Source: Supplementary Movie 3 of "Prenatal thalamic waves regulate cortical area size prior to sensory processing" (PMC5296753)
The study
The authors image calcium in acute brain slices from mouse embryos to describe spontaneous activity in the thalamic nuclei that serve different senses, and test whether this activity matters for the development of sensory areas of the cortex.

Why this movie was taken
It is part of the basic description of activity in untreated control tissue. It shows an acute slice from an E16.5 control embryo, of a kind cut to keep the auditory nucleus (MGv) and the somatosensory nucleus (VPM) together. The slice is loaded with the calcium dye Cal520 and filmed by widefield fluorescence with a CCD camera. Pseudocolour shows the change in dye fluorescence, which reports calcium. Single panel; the printed labels mark VPM and MGv, and the dashed outline is labelled MGv. No stimulus or drug is mentioned. Frames are 250 ms apart, about 7 s in real time. No scale bar or clock is visible in the frames supplied.

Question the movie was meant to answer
How does spontaneous calcium activity behave over space and time in the VPM and MGv of this slice?

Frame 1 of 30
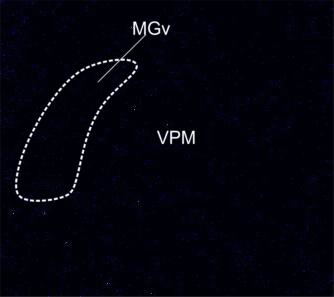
The slice holds two neighbouring sensory relay nuclei of the embryonic mouse thalamus: the MGv, which will carry auditory signals to cortex, and the VPM, which will carry touch signals from the face and whiskers. Their principal cells are young glutamatergic neurons, and at E16.5 thalamic axons are generally still reaching or waiting beneath the cortex, before the sense organs can deliver mature input. Developing networks of this kind often generate their own activity: a few cells depolarise, voltage-gated channels admit calcium, and neighbours are recruited through gap junctions, synapses or released transmitter. Which of these operates here cannot be read from Cal520 alone, which reports the calcium rise and, in widefield, sums it over many cells, their processes and perhaps glia. With no stimulus mentioned, the movie asks where events begin, how far they spread, and whether the two nuclei act separately or together.

At this moment both nuclei are at rest. Cal520 shows no coordinated rise in the MGv or around the VPM label, and the few scattered specks are too small and isolated to count as a population event. Because the display shows change in fluorescence, darkness means calcium near baseline, and says nothing against living, dye-loaded neurons being present.

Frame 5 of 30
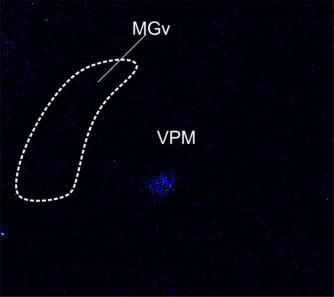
A small group of neighbouring cells, most likely in the VPM, has started a calcium event together. Cal520 is at baseline there through the first second, then rises across a compact patch just beyond the VPM label within a single 250 ms interval. The VPM border is not drawn, so the assignment rests on proximity to the label.

One or a few cells probably reached threshold on their own, opening voltage-gated calcium channels, and close neighbours joined through gap junctions or local transmitter release. In other immature networks, persistent sodium or T-type calcium currents can make such cells the starters. Recruitment within the patch was too quick for this frame rate to show its order, and light scatter in widefield could make a few active cells look like a larger group.

The rise is still weak, which fits an event caught at its onset. The MGv stays at baseline, so the event begins without it.

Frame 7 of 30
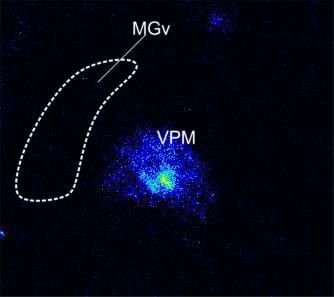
The event is now recruiting much of the VPM, spreading outward from the group of cells that started it. Over half a second the Cal520 rise expands in all directions and reaches tissue under the VPM label, which strengthens the earlier assignment to this nucleus. The starting cells show the largest rise, probably because they have been admitting calcium longest or firing most. Scattered light from this core adds to the halo, but the broad, uneven outer zone suggests that new cells are joining.

Such rapid spread fits depolarisation passing between neurons, by gap junctions or synapses, better than the slower calcium waves known in glia, though without a scale bar or a blocker this remains a guess.

The MGv stays at baseline although the active zone now approaches its border. A separate small, weak rise outside the MGv, well away from the VPM event, appeared during the spread and persists; its nucleus is unlabelled, and nothing visible links the two.

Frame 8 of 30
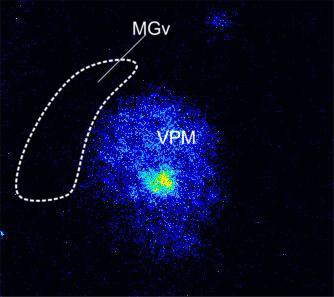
Most of the tissue around the VPM label has now joined the event, and the starting cells are still gaining calcium. In 250 ms the Cal520 rise has advanced on several sides, furthest along the axis running through the label and away from it, and its edge has come up against the MGv border. Far from the core the rise is weak but patchy, and in places as strong as in tissue closer in. Scattered light would fade steadily with distance, so this supports each group of neurons responding in turn and passing depolarisation on.

The core's larger rise probably reflects longer or more intense firing there, with calcium entering faster than pumps and buffers clear it.

The MGv interior is still at baseline even where active tissue adjoins it. That could mean few functional connections cross the border, or simply that the front has only just arrived; the next frames should separate these.

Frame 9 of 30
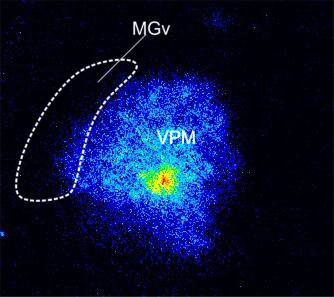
The calcium event has now crossed the drawn border into the MGv, so the quiet MGv of the last note at least partly reflected a front that had only just arrived. Cal520 rises weakly in the part of the MGv facing the most active VPM tissue, continuous with the VPM rise, while the MGv's far side and upper end stay at baseline. Neurons near the border are probably being depolarised by active neighbours, which would suggest the two nuclei are functionally coupled. Scattered light, active VPM processes or an approximate outline could also give a weak, border-hugging signal; spread deeper into the MGv would argue against these.

Within the VPM, cells already recruited are gaining calcium almost everywhere, and the starting cells remain the peak. The gain is large around the core and toward the MGv, but just as large at the advancing rim beyond the label. New recruitment at the edge therefore runs alongside continued firing and calcium entry behind the front. The separate rise outside both nuclei has weakened in this interval without spreading, consistent with a small local event, though it is too faint to say that it is ending.

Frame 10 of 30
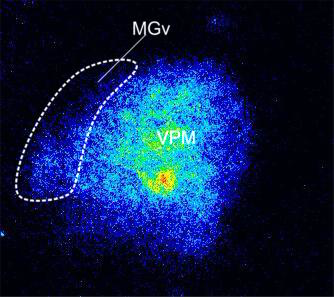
The calcium event now reaches deep into the MGv, which makes real recruitment of the auditory nucleus more likely than spill from the VPM. In 250 ms the weak Cal520 rise extends from the border almost to the far side of the MGv's lower half, and patches well inside are about as strong as those nearer the border, whereas scattered light should fade steadily with distance. MGv neurons are probably being depolarised by the VPM event, although active VPM processes remain possible. The upper MGv stays mostly near baseline, so recruitment within the nucleus is uneven.

In the VPM, the starting cells have stopped gaining calcium, and their brightest zone is slightly smaller, probably because clearance now matches or exceeds entry. Cells recruited later, around the label and beyond it away from the core, are gaining most and narrowing the difference. Such a delayed local rise supports each population generating its own response. The outer edge advances modestly on the side away from the MGv, but barely at the VPM event's lower end, where spread may be reaching its limit.

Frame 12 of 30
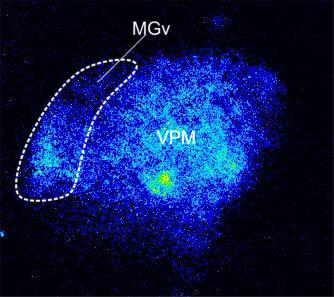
The MGv is now generating its own calcium rise while much of the VPM begins to recover. Over half a second, Cal520 climbs to a local peak near the MGv's far edge, even as the VPM tissue facing it dims. Light scattered from the VPM should have faded with its source, so this largely rules out spill as the explanation for that peak. MGv neurons have probably reached threshold themselves, though incoming active processes could contribute. The upper MGv is rising only faintly.

In the VPM, calcium now falls across the starting cells, the tissue around the label and the whole side facing the MGv, as pumps and buffers outpace entry. The opposite flank is still being recruited: the front advances away from the MGv and reaches a small territory at the event's far corner, while a new local peak forms in the flank behind it. Activity therefore travels as a wave with a recovering rear, although the undrawn VPM border may already have been crossed on that side. The lower end fades with little further advance, supporting a limit there.

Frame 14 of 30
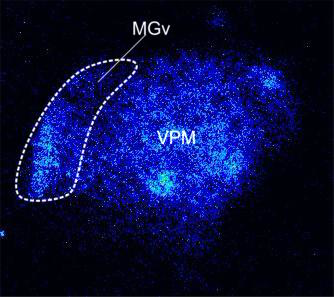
The event is now winding down in the VPM while activity persists at its two opposite ends. Over half a second Cal520 falls across most of the VPM, including the late-recruited flank that had just formed its own peak, so calcium clearance now exceeds entry almost everywhere. The starting cells still stand out, probably because they took in the most calcium and have furthest to recover.

In the MGv, cells along the far edge gain calcium up and down the nucleus, forming a band that peaks midway through the interval and then starts to dim. The MGv tissue facing the VPM is weaker than this band, which further supports a locally generated response. The upper MGv stays faint, so its cells may be less excitable or less connected.

At the wave's opposite end, the small territory the front had just reached keeps gaining calcium and now stands out as a compact group, while the weak outer edge moves slightly farther from the MGv. These cells may lie in a neighbouring thalamic territory, since no VPM border is drawn.

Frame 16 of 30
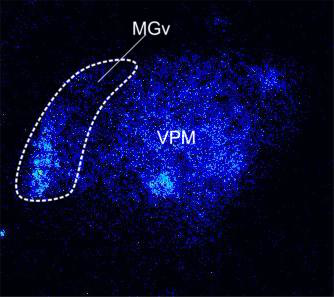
The VPM keeps recovering, while part of the MGv remains active on its own schedule. Over half a second, Cal520 falls across the broad VPM territory, and fastest in the tissue beside the MGv, where calcium approaches baseline and now separates the two active regions. In the MGv, the far-edge band narrows: its upper part dims, but small groups toward the lower end hold or gain calcium. The dimming in the last note was therefore not the end of MGv activity. With the adjoining VPM so quiet, these groups are probably sustained by their own firing and local connections.

The starting cells decline slowly and stay clearly above their surroundings. A large calcium load could explain this, but some continued firing is also possible, since dye and clearance kinetics alone would not obviously keep so sharp a patch. The late group at the opposite end is also fading, and the outer edge no longer advances, so the wave has probably run its course there.

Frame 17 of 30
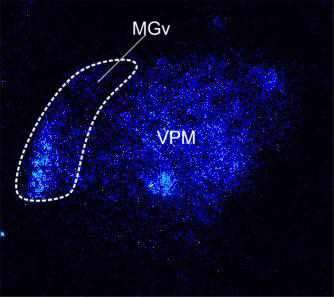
Both nuclei are now recovering together, and no new cells are recruited. In 250 ms Cal520 falls modestly across the broad VPM, including the late-recruited flank, so extrusion and uptake into stores are probably still outpacing entry. The decline is gradual and tissue-wide, as expected when most neurons have stopped firing and are clearing calcium, although Cal520's own unbinding also slows the apparent fall.

In the MGv, the small groups toward the lower end that had held or gained calcium now begin to dim as well, so their prolonged activity is probably ending. They still stand out from the rest of the nucleus, consistent with their later start.

The starting cells lose some calcium but remain the clearest patch in the VPM. As the surrounding signal falls, the patch looks like a larger and a smaller cluster, hinting at more than one group of cells, though noise limits that reading. Whether they are still firing or only clearing a larger load remains open.

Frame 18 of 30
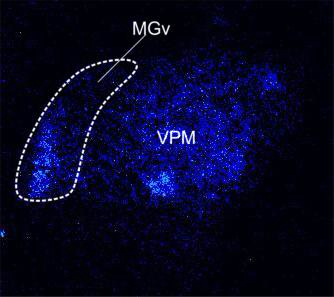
The VPM continues to recover, and its calcium is now falling unevenly. In 250 ms Cal520 drops across most of the nucleus, leaving the tissue toward the MGv and the upper VPM patchy and near baseline. The late-recruited flank away from the MGv keeps a little more signal. That fits the order of recruitment: cells that fired later have had less time to pump calcium out or into stores.

The starting cells break this rule, since they rose first yet still stand out most in the VPM. Both of their clusters lose calcium, by roughly a sixth or less, and the larger one stays the stronger. They therefore give no good evidence of different time courses. The rest of the VPM loses closer to a quarter, so the starting cells are clearing more slowly than the tissue around them. A larger calcium load, weaker clearance or some continued firing could each explain this.

In the MGv, the lower far-edge groups fall by about a quarter, so the decline that began in the last interval is continuing there. No new cells are clearly recruited in either nucleus.

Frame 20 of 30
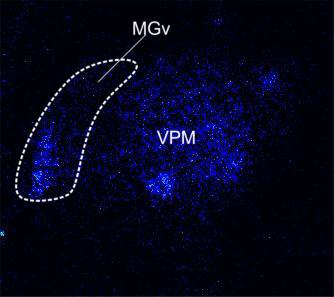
The event is breaking down into residual islands as calcium clearance brings most of both nuclei toward rest. Over half a second Cal520 falls across the VPM, leaving a sparse, patchy signal that is lowest beside the lower MGv. It persists mainly in the starting cells, the late-recruited flank and the compact late group at the far end, which stays distinct as its surroundings approach baseline.

In the MGv, the lower far-edge groups continue to dim and the active strip narrows, with no sign of a second rise. Their local firing has probably stopped or become sparse, leaving calcium to be pumped out or stored.

Both clusters of starting cells also lose calcium, at about the same relative pace as each other, so they behave as one population. Slow clearance of a large load could explain most of what remains there, though low-rate firing is not excluded. No new cells are recruited, so the tissue behind the wave stays quiet, perhaps because it is refractory or simply lacks a new trigger.

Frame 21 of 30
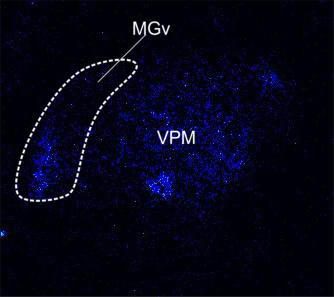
Calcium clearance is bringing the broad VPM closer to rest, while the starting cells recover more slowly than most of the tissue they recruited. In 250 ms Cal520 falls across most of the VPM, and the late-recruited flank away from the MGv loses about 40% and with it much of its remaining distinction. These neurons have probably stopped firing and are pumping out or storing their last excess calcium.

The starting cells also dim, but by only about a quarter, so they stand out more sharply from that flank. Although they rose first, they are outlasting cells that joined about a second later, so time since recruitment cannot explain the pattern. A larger load or weaker clearance could, as could sparse continued firing; their steady loss shows only that removal now exceeds entry.

In the MGv, the lower far-edge strip dims by about a third but persists, and the compact late group at the wave's opposite end also weakens. No new cells are recruited in either nucleus.

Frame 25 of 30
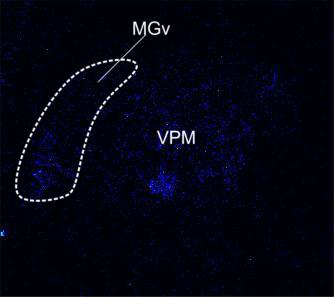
Both nuclei are now close to rest, because calcium clearance has had a full second with no visible new recruitment. Cal520 falls gradually across the broad VPM until the late-recruited flank barely differs from its surroundings, and the compact late group at the wave's far end almost disappears. In the MGv, the far-edge strip fades to faint remnants, mostly toward its lower end, so its neurons have probably stopped firing as a group.

The starting cells are now the clearest remaining patch. They lose about 40% of their signal over the second, while the flank and the MGv strip lose about 60%. This slow loss fits a large calcium load still being cleared, or weaker clearance, though sparse firing cannot be ruled out. The two clusters within the patch, which kept their places while the signal was stronger, can no longer be told apart reliably as it sinks toward the noise.

Traces still remain five seconds after the event began. The quiet behind it fits refractoriness or simply the lack of a new trigger.

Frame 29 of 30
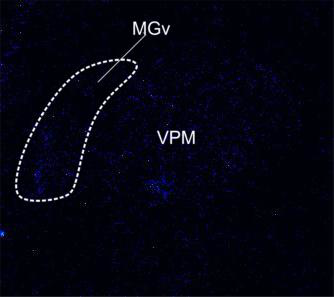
Both nuclei have almost returned to rest, and the last second is mostly slow calcium clearance. Cal520 sinks to near-baseline flicker across the broad VPM by the middle of the interval, and no new cells are recruited. The starting cells fade with only small fluctuations to a faint patch, and the MGv keeps weak remnants along the lower far edge. The starting cells' decline without a clear rebound favours removal of a large calcium load over sustained firing, though sparse spikes could go undetected. These traces persist about six seconds after onset.

Recruitment took about two seconds and recovery about twice that, as expected when channels admit calcium faster than pumps and stores remove it. The movie therefore shows one VPM-initiated wave that engaged much of the VPM and part of the MGv. It suggests functional coupling between the nuclei, but cannot show how, how often events recur, or whether the MGv can start them.

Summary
The embryonic thalamus here generates its own activity. A few young neurons probably reach threshold, admit calcium and depolarise their neighbours, while pumps, buffers and stores restore rest. Cal520 reports the calcium but not the route of spread. A review describes embryonic thalamic waves as carried by gap junctions (PMC7619050), which fits the speed seen here, but nothing in this slice tests it.

Both nuclei were quiet at 0 s. By 1.0 s a compact group, most likely in the VPM, had started an event, and by 1.75 s most of the tissue around the VPM label had joined. The wave entered the MGv by 2.0 s and reached deep into its lower half by 2.25 s. At 2.75 s the MGv had its own peak near its far edge, highest at 3.0 s, while the VPM beside it was already dimming. The last clear recruitment, at the wave's opposite end, ran from about 2.5 to 3.0 s, and a compact group there peaked at 3.25 s. Calcium then fell in both nuclei, leaving residual islands at 4.75 s and faint traces in the starting cells and lower MGv at 7.0 s. No second event followed.

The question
Partly answered. In this slice, one spontaneous event began focally in the VPM, spread as a wave through much of it, and reached the MGv about a second later. Frame 5 shows the start, frames 7–8 the spread through the VPM, frames 9–10 the crossing, and frames 12–14 the MGv's local peak. Frames 16–29 show recovery, slower than recruitment. The nuclei therefore share this event, although MGv recruitment was weaker and uneven. In the paper's other control slices, a wave starts in the VPM and enters the visual dLGN, or starts in the dLGN and enters the VPM, so the VPM is not the only possible starter. One event in about 7 s cannot show how often waves recur, whether the MGv can start them, or what carries them. The VPM border is not drawn, so the wave's full extent within that nucleus is uncertain.

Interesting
First, the starting cells rise first, peak highest and remain visible at the end (frames 5, 9 and 29). They also clear more slowly, with the displayed signal falling by about two-thirds in roughly 1.5 s, against 1.0–1.3 s in most other tissue. They could be pacemakers, or simply take in more calcium or clear it slowly. The pattern is clear but its cause is not. Longer recordings would show whether the site repeats, and patch recording there could separate firing from slow clearance.

Second, MGv calcium peaks along the edge farthest from the VPM (frames 12–20), while the upper MGv stays faint. In the control slice where a VPM wave enters the dLGN, the dLGN's far side also becomes brighter than the side facing the VPM, so this may be a shared feature of how these nuclei are recruited. Far-edge cells may be more excitable or receive selective input. I am fairly confident of the pattern, although uneven dye loading could contribute. Measuring resting Cal520, depolarising the whole slice with potassium, and cutting the border would test this.

Third, a compact group at the wave's opposite end rises late and outlasts its surroundings (frames 12–20). It may be a far part of the VPM or a neighbouring nucleus. The dLGN is unlikely, because both geniculate nuclei lie toward the lateral edge of the thalamus and this group is on the side away from the MGv. A higher-order nucleus such as POm is possible, but waves are reported to engage first-order nuclei first and higher-order ones by E18 (PMC7619050), so this would be early. My confidence is low. Staining the slice for nuclear markers after imaging would identify it, and gap-junction or receptor blockers could test how the wave reaches it.

